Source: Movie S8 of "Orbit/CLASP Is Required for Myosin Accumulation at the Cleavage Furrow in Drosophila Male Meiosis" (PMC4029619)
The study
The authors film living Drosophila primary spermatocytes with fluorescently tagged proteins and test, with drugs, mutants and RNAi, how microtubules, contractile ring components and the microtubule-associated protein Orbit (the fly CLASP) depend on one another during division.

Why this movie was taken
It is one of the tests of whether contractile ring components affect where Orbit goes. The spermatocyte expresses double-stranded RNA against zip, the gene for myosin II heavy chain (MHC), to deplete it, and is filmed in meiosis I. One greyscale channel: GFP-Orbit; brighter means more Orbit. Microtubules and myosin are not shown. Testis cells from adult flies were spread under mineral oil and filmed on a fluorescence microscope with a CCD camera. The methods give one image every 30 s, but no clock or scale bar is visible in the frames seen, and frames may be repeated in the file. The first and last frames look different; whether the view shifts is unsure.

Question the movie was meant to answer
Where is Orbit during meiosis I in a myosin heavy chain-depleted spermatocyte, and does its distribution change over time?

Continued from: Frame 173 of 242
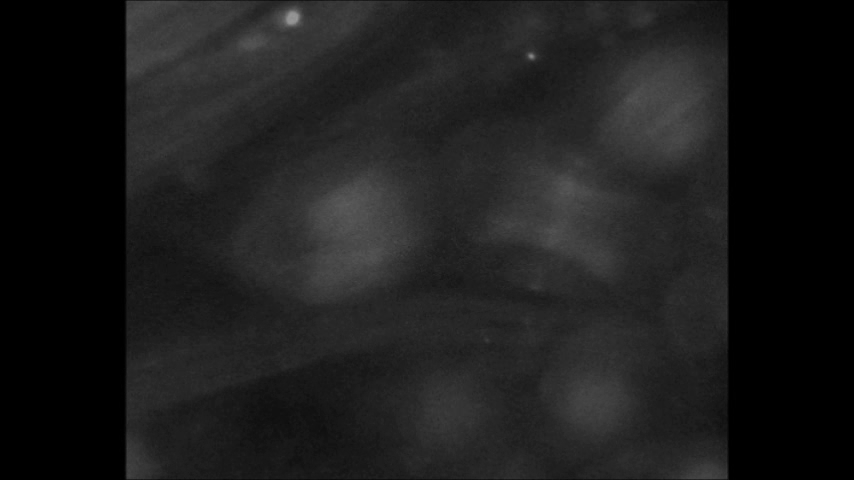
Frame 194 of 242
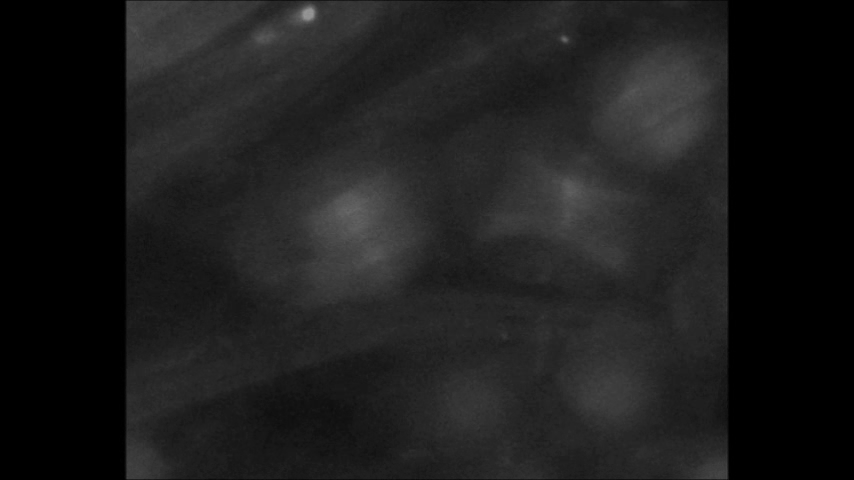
The interior bundles of the spindle-bearing cell are being gathered together at their Orbit-bearing middles. The width they span across the equator falls by about 30% over two images, roughly a minute by the methods. The upper patch becomes compact, and a line still links it to the lower track, whose middle arches inward while its ends flare. Crosslinking or sliding at a central spindle could draw bundles together like this.

The equatorial periphery does not follow. The lower outer focus fades into faint haze but remains detectable, as does its partner beyond the upper patch, and their separation is unchanged within a few per cent. Normally the interior and peripheral populations coalesce as the furrow starts to ingress (PMC8870657); here the interior set compacts while the peripheral Orbit foci stay put, as expected if the cortex is not being pulled in.

In the left cell, a broad patch and lower band condense by frame 190 into a compact patch and a smaller one roughly in line, so Orbit is probably gathering midway there too. The upper right neighbour shows more distinct oblique tracks but no band. Depletion remains unverified.

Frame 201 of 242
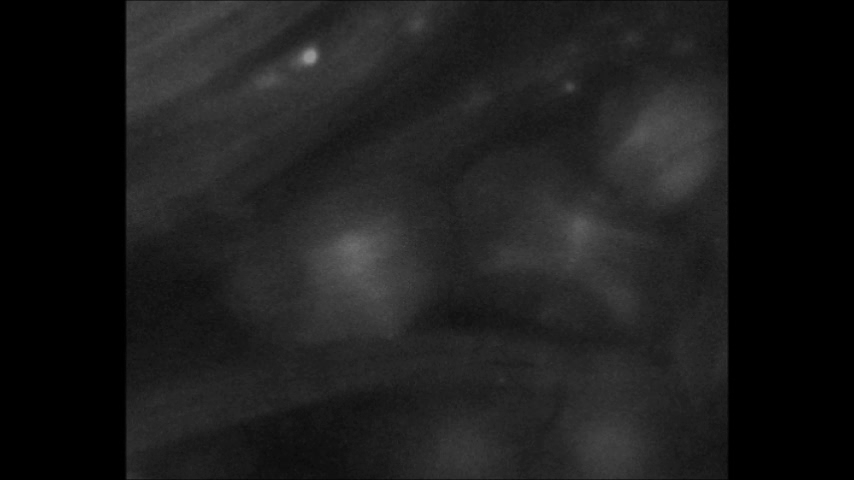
The interior bundles in the spindle-bearing cell continue to converge, though more slowly: Orbit's upper patch is rounder, the lower track's middle nearly joins it, and the width across them falls by a further tenth. The flaring ends of the lower track are softer, which could mean that Orbit favours the overlapping ends or only that blur hides faint arms first. The outer foci on either side are faint, but their spacing is unchanged, so the equatorial periphery still does not close in. One half of the cell is visible as a rounded lobe whose outline dips toward the upper focus; that could be a shallow indentation, or pressure from the neighbour beside it.

In the left cell, the smaller patch is less distinct. One compact Orbit patch now grades into a wedge reaching toward the lower margin, perhaps converging bundles seen obliquely, so the equatorial band there is less secure.

The upper right neighbour carries Orbit on two clearer lateral bands separated by a darker interior, still without a midline band, consistent with an earlier stage.

The tissue shifts and small bright foci outside the cells change sharpness, so focus contributes to these details.

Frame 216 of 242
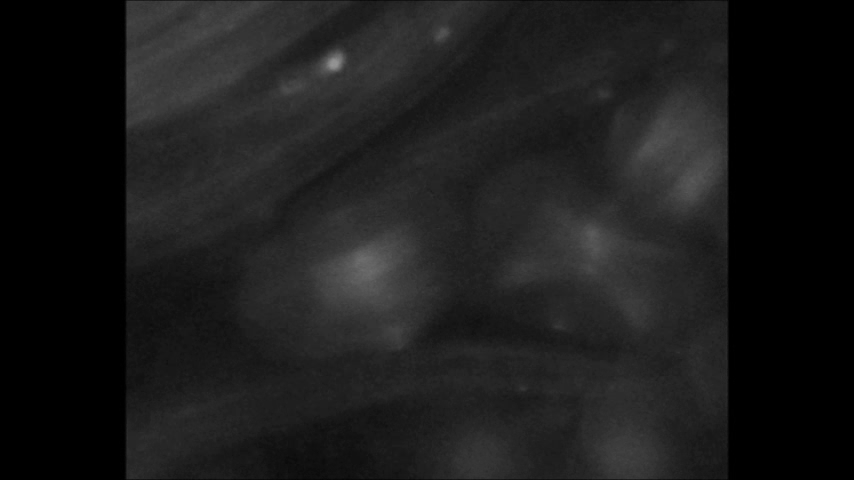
Orbit in the spindle-bearing cell has settled into a compact midzone. The interior bundles now span about three fifths of their width at frame 173 and have stopped narrowing; the upper patch extends as a thin line to the arched lower track, whose flaring ends are clearer again, so their earlier softening was probably blur. The lower outer focus sharpens by frame 216, in line with the patch and the fainter focus beyond it. The two foci keep their spacing, so peripheral Orbit persists at an equator that is not closing, apart from a possible shallow dip at the upper margin.

In the left cell, the wedge resolves into a broad central patch and a separate small spot at the lower margin, level with the patch. That repeats the layout of an interior midzone flanked by a peripheral focus, so this cell has probably reached the same state. The upper right neighbour's two lateral bands sharpen, still without a midline band.

All the cells drift as details return, so refocusing contributes to the sharpness. Orbit's retention without ingression fits independence from ring contraction, if myosin was depleted.

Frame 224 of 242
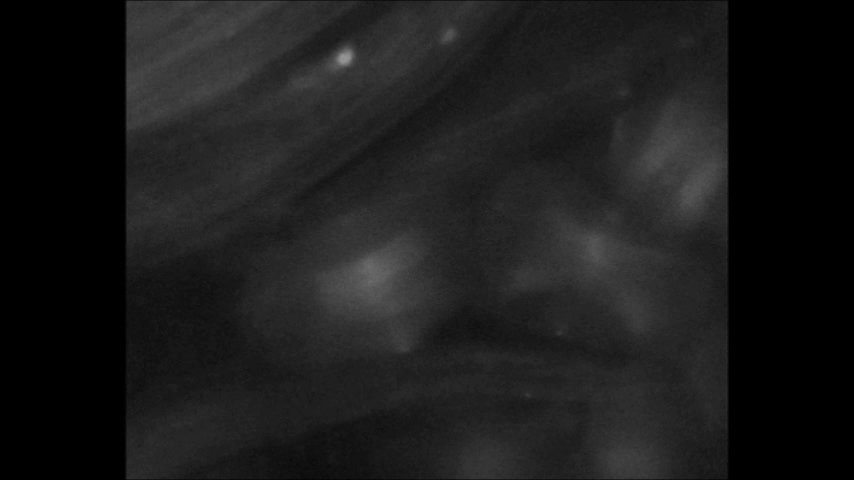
Orbit stays concentrated midway along the bundles in the spindle-bearing cell: the upper patch and arched lower track persist, slightly softer, and the interior bundles span the same compact width. The foci on either side keep their distance from each other as everything drifts, so the equator is not visibly narrowing, as expected if the ring lacks myosin, but also before effective furrowing. The lower focus is now almost point-like. It has kept its place opposite the midzone in successive images, so Orbit on a peripheral bundle or at the equatorial cortex still fits better than a stray particle; a similar tiny point lies well outside the cell, so the shape alone would not decide it.

In the left cell, the central Orbit patch again grades toward the small spot at the lower margin, probably bundles seen obliquely. The upper right neighbour's two lateral bands are separated by a clearer dark gap, still without a midline band, fitting an earlier stage.

One new image, at frame 224, separates these states, and the small changes in sharpness come with drift, so refocusing is a sufficient cause.

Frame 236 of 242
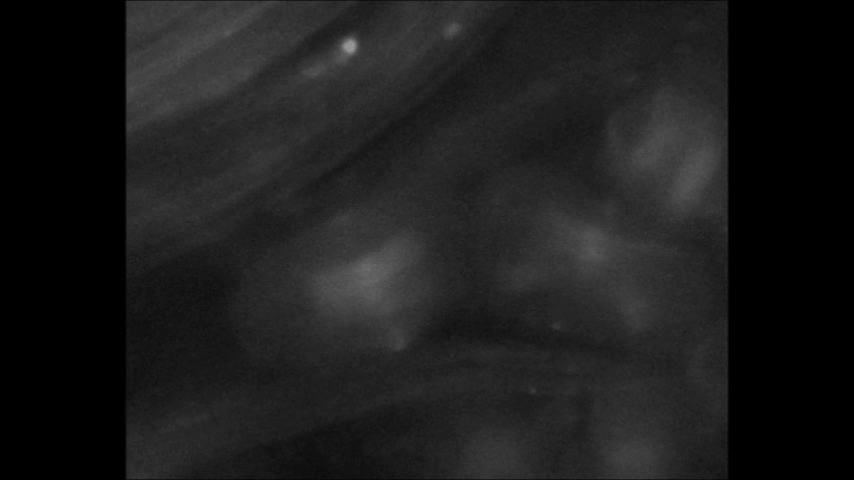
Orbit stays concentrated midway along the bundles in the spindle-bearing cell, where the patch and arched lower track persist, though softer. The foci beyond either side of this midzone keep their spacing to within a few per cent, so the equator is still not visibly narrowing while the interior bundles remain compact.

The upper right neighbour shows a clearer faint rim around its two Orbit bands, which lie inside it. Orbit there is therefore probably on internal microtubule bundles rather than the boundary itself, whether that is the spindle envelope or the cell edge. It still has no midline band.

In the left cell, the spot at the lower margin lengthens into a short streak pointing toward the central patch, and a fainter spot lies beyond the patch on the opposite side. Interior Orbit flanked by peripheral foci repeats the arrangement of the spindle-bearing cell, which makes a simple particle less likely.

The one new image, at frame 233, comes with a small tissue shift, so refocusing may explain the softening. Midzone and peripheral Orbit persist without evident ingression, compatible with myosin-independent retention, but depletion remains unverified.

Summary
Spermatocytes in meiosis I build a spindle within a persisting envelope. In anaphase, peripheral microtubules reach the cortex while interior bundles form inside, and the two sets normally coalesce as the furrow starts to ingress (PMC8870657).

Early on, GFP-Orbit lay along rims, arcs and streaks around rounded zones, with internal foci (frames 1-86), probably on the spindle envelope and microtubules beside it. By 96-113 the cell right of centre showed interior tracks with aligned bright middles and an Orbit focus near each margin. The central cell, seen obliquely, had the same bands and one outer focus. After the tissue moved at 121, the cell seen best is this former central cell. Its Orbit tightened into midline patches (147-173), and the interior bundles then drew together, losing about 40% of their width by 207. The foci on either side kept their spacing within a few per cent from 139 to 233. A left cell reached a similar layout less cleanly. An upper right cell, probably the former top cell, kept two lateral bands.

The file holds 28 separate images, each shown for eight or nine frames, about 13.5 min at the stated 30 s. Abrupt changes therefore say nothing about speed, and drift and refocusing affect many details.

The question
The movie answers this fairly well for location and change, less well for cause. Orbit is first beside the spindle and at internal foci. In at least two cells it then concentrates midway along interior bundles and at foci at the equatorial periphery (96-120; in the central cell to the end). The central cell can be followed through this change, although it is out of focus from about 19 to 86. Orbit stays at both places without clear ingression, apart from a possible shallow dip at one margin. If myosin heavy chain was depleted, Orbit therefore reaches and stays at the midzone and equatorial periphery without ring contraction. No myosin, membrane or microtubule signal verifies depletion or stage. In the study's companion movies, a control cell's ring closes, and an anillin-depleted cell's Orbit line shortens as its margin indents.

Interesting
First, the interior bundles converge (173-207, about two minutes) while the peripheral Orbit foci stay apart. Midzone crosslinkers might gather the interior set without the ring, whereas joining it to the peripheral set may need contraction. Bundles also converge in the companion movie of a Pebble-depleted cell. Tilt or pressure could contribute. Confidence is moderate. Confocal stacks with tubulin and membrane markers, with and without Feo, would test it.

Second, paired Orbit foci flank the midzone (96-113 in one cell, 139-233 in another). They could be the midpoints of peripheral bundles or a cortical Orbit ring in section. Confidence is moderate that they are equatorial, low for which structure; the upper one is faint in the second cell. Optical sections and brief microtubule depolymerisation would separate these.

Third, the cell that kept a rim and internal spots longest (frames 27-138) is probably the one that still lacks a midline band at 233. This suggests a lag or arrest, or separate cysts, though its viewing angle may hide a band. Confidence is moderate for the difference, low for its cause. Filming chromosomes in intact cysts would test it.

